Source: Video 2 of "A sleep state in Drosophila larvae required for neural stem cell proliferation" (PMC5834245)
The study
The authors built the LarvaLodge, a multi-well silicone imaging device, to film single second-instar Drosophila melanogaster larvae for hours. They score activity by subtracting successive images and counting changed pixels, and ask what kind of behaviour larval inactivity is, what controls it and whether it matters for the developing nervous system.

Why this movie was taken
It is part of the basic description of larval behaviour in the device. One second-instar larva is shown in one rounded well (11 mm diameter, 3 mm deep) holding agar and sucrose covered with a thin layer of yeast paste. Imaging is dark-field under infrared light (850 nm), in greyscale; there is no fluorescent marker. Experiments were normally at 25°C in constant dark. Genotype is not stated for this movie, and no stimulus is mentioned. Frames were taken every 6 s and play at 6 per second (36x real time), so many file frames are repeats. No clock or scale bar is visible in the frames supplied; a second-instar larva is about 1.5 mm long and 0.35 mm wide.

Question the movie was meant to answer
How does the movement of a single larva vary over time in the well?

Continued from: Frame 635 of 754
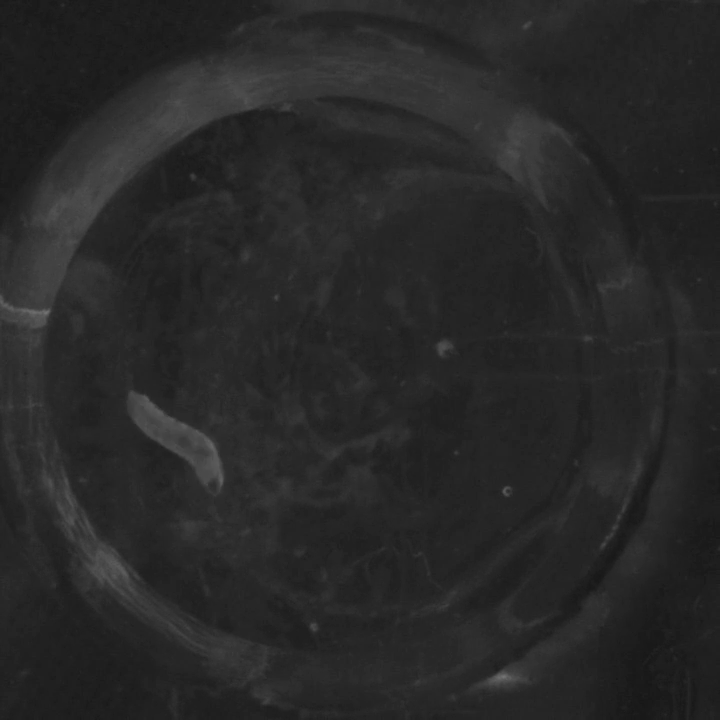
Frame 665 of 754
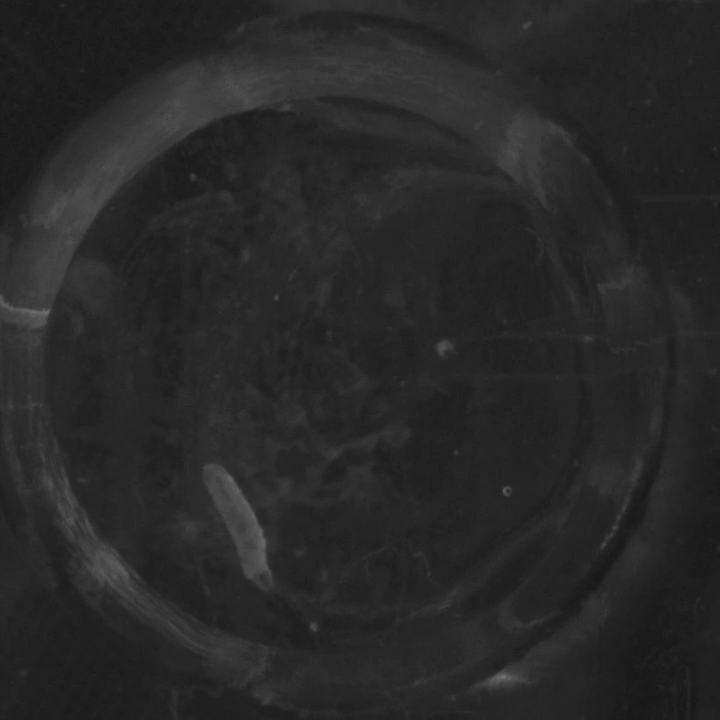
The larva keeps crawling head-first, but its short run across the food curves back toward the wall. Its rear follows the wallward head bend seen at frame 635, and the nearly straight trunk now points at another stretch of wall, rather more than half a body length ahead. The excursion has so far cut across the margin of the arena, not through its centre.

Progress is intermittent. Two small tail advances are followed by a stall, when the dark-tipped head narrows forward and then draws back, making the body shorter and thicker. The head then re-extends as the tail jumps ahead by about 0.4 body length, within one 6 s imaging step. From other work, a single crawling wave covers about 0.2 body length in about a second (third-instar larvae, PMC9199175), so the jump probably took at least two waves.

Head strokes during the stall could be raking in yeast or probing, but swallowing is not visible. Such stop-and-go travel fits foraging; slow exploratory crawling remains possible.

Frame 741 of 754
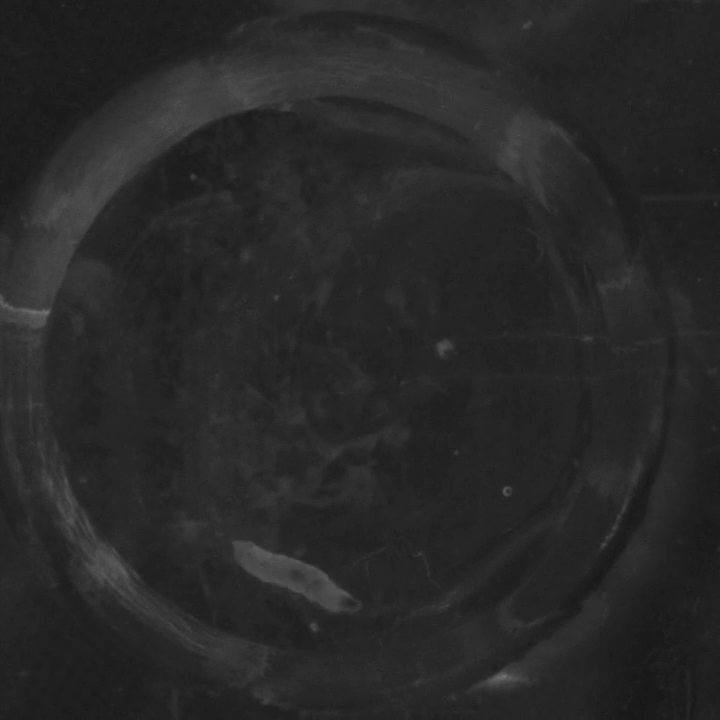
The larva completes its approach to the wall, probes it, then backs off abruptly and steers onto a path along the edge. At first it crawls slowly wallward, head and tail advancing together by about half a body length, until its dark-tipped head reaches the well's margin and bends sharply to one side along it, back the way it has come round the well. Within one 6 s imaging step it then shortens by about a fifth or more, becoming thick and blunt, while the tail also shifts back by roughly 0.2 body length. Longitudinal muscles on both sides probably contracted, with a brief whole-body backing like that at frame 551 but smaller.

The head re-extends to the opposite, arena side, bending the body into a shallow C. The tail creeps after it, the head makes small movements and bends further arena-side, and the trunk finally straightens as the head stretches forward, turning the heading by roughly 40°. Asymmetric anterior contraction probably set the turn, and forward waves then carried the rear into line, though they are not resolved.

Retreat directly after the head had reached the margin makes touch a plausible trigger, although the exact point of contact is unclear and a spontaneous reversal would look the same. As in earlier bouts, slow advance alternates with reorientation near the edge, so activity remains high while the tail's net travel is only about 0.6 body length.

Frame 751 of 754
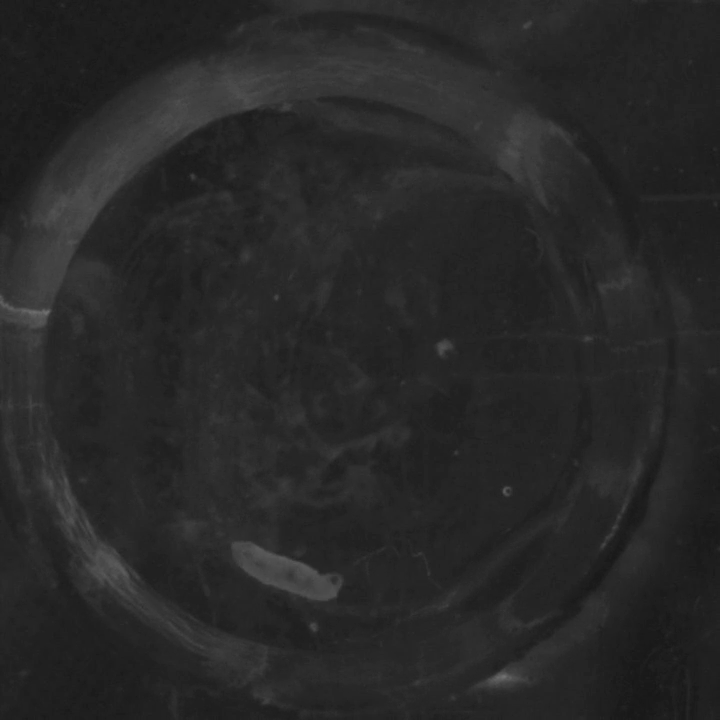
The larva breaks off its advance along the edge in two steps, first withdrawing its head and then casting it toward the arena. The dark-tipped cone first shortens to a blunt end with the mouthparts no longer distinct, and the body loses roughly 15% of its length. The head then re-emerges folded sharply to the arena side, with the mouthparts at its tip, while the tail stays in place throughout.

Longitudinal muscles on both sides probably contracted first, drawing in the anterior segments and pushing fluid into the now thicker trunk. Stronger arena-side contraction then probably made the bend. This resembles the withdrawal over an anchored rear at frame 405, but here the retraction is seen before the turn.

The head had been close to the edge, so touch may have prompted the withdrawal, though spontaneous casting or a raking stroke is possible. No new heading is set, since the trunk has not followed. The larva is still awake and foraging or exploring, not entering rest.

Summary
Segmental muscles around a fluid-filled body cavity, patterned by nerve-cord circuits, let the larva crawl, bend, back up or stay still. Times assume 30 file frames per second (about 15 min in all, one new image per five file frames). The larva first probed the wall repeatedly, with backing, short advances and head casts (frames 1–191, 0–3.8 min). It settled after frame 191, and from about frame 211 to 341 (4.2–6.8 min, about 2.5 min) it lay motionless, including its head, apart from a tiny head shift. It resumed without visible disturbance, head and tail moving within the same imaging steps, and crawled along the edge by frame 411 (8.2 min). A second, mostly still pause of about 80 s (frames 431–501, 8.6–10 min) was broken by one extension and withdrawal of the head. The rest was active apart from brief holds: wall contact, casts to both sides, backing and reversed bends (frames 505–621, 10–12.4 min), a short run across the food margin (635–665), renewed wall probing with backing near frame 701, and edge-following and casting until frame 751 (15 min). Single contraction waves and swallowing were never resolved.

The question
The movie answers the descriptive question clearly for this larva: movement is intermittent, not steady. Active bouts of casting, crawling and backing (frames 55, 131, 405–411, 511–665, 741–751) alternate with brief stops (frames 71–85, 575–591) and two quiet bouts (211–341, 431–501). Both ended spontaneously, so they were reversible. LarvaLodge work counts zero change between 6 s images as sleep (PMC11262794), and most of both bouts is close to that. The movie answers only partly what the stillness is. With no arousal test or deprivation, sleep cannot be separated from quiet wakefulness. Feeding is unlikely during the still stretches, since feeding larvae in the same device move their heads at almost every image. One animal over minutes also cannot give typical bout lengths, total rest or any rhythm.

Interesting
1. The larva stayed in the outer part of the well and progressed nearly halfway round it in one direction, despite reversals (frames 1, 225, 411, 621, 751). Its tail end travelled several times farther than its net displacement. This could be edge attraction, wall-guided steering or uneven food. I am sure of the path, unsure of the cause. Many larvae in wells of different size, with uniform food and silenced touch neurons, would test it.

2. The second quiet bout contained a single head extension and withdrawal (frames 451–455) followed by further stillness, whereas the first had only a tiny head shift (frame 291). Head withdrawal also accompanies quiescence in another movie of this study, so it may be a posture change within rest rather than feeding. Confidence is moderate. Faster, closer imaging of mouth hooks with dyed food, plus graded stimuli before and after such a withdrawal, would test it.

3. After the first quiet bout, the larva crept forward a little, then anchored its tail for some 20–30 s of head strokes before crawling properly (frames 341–401). Crawling circuits may restart in a hesitant way, or hunger may bring a spell of feeding first. Confidence is low from one event, and 6 s images cannot order head and tail onset. Faster imaging of many bout endings, with calcium imaging of anterior and crawling motor neurons, would test it.

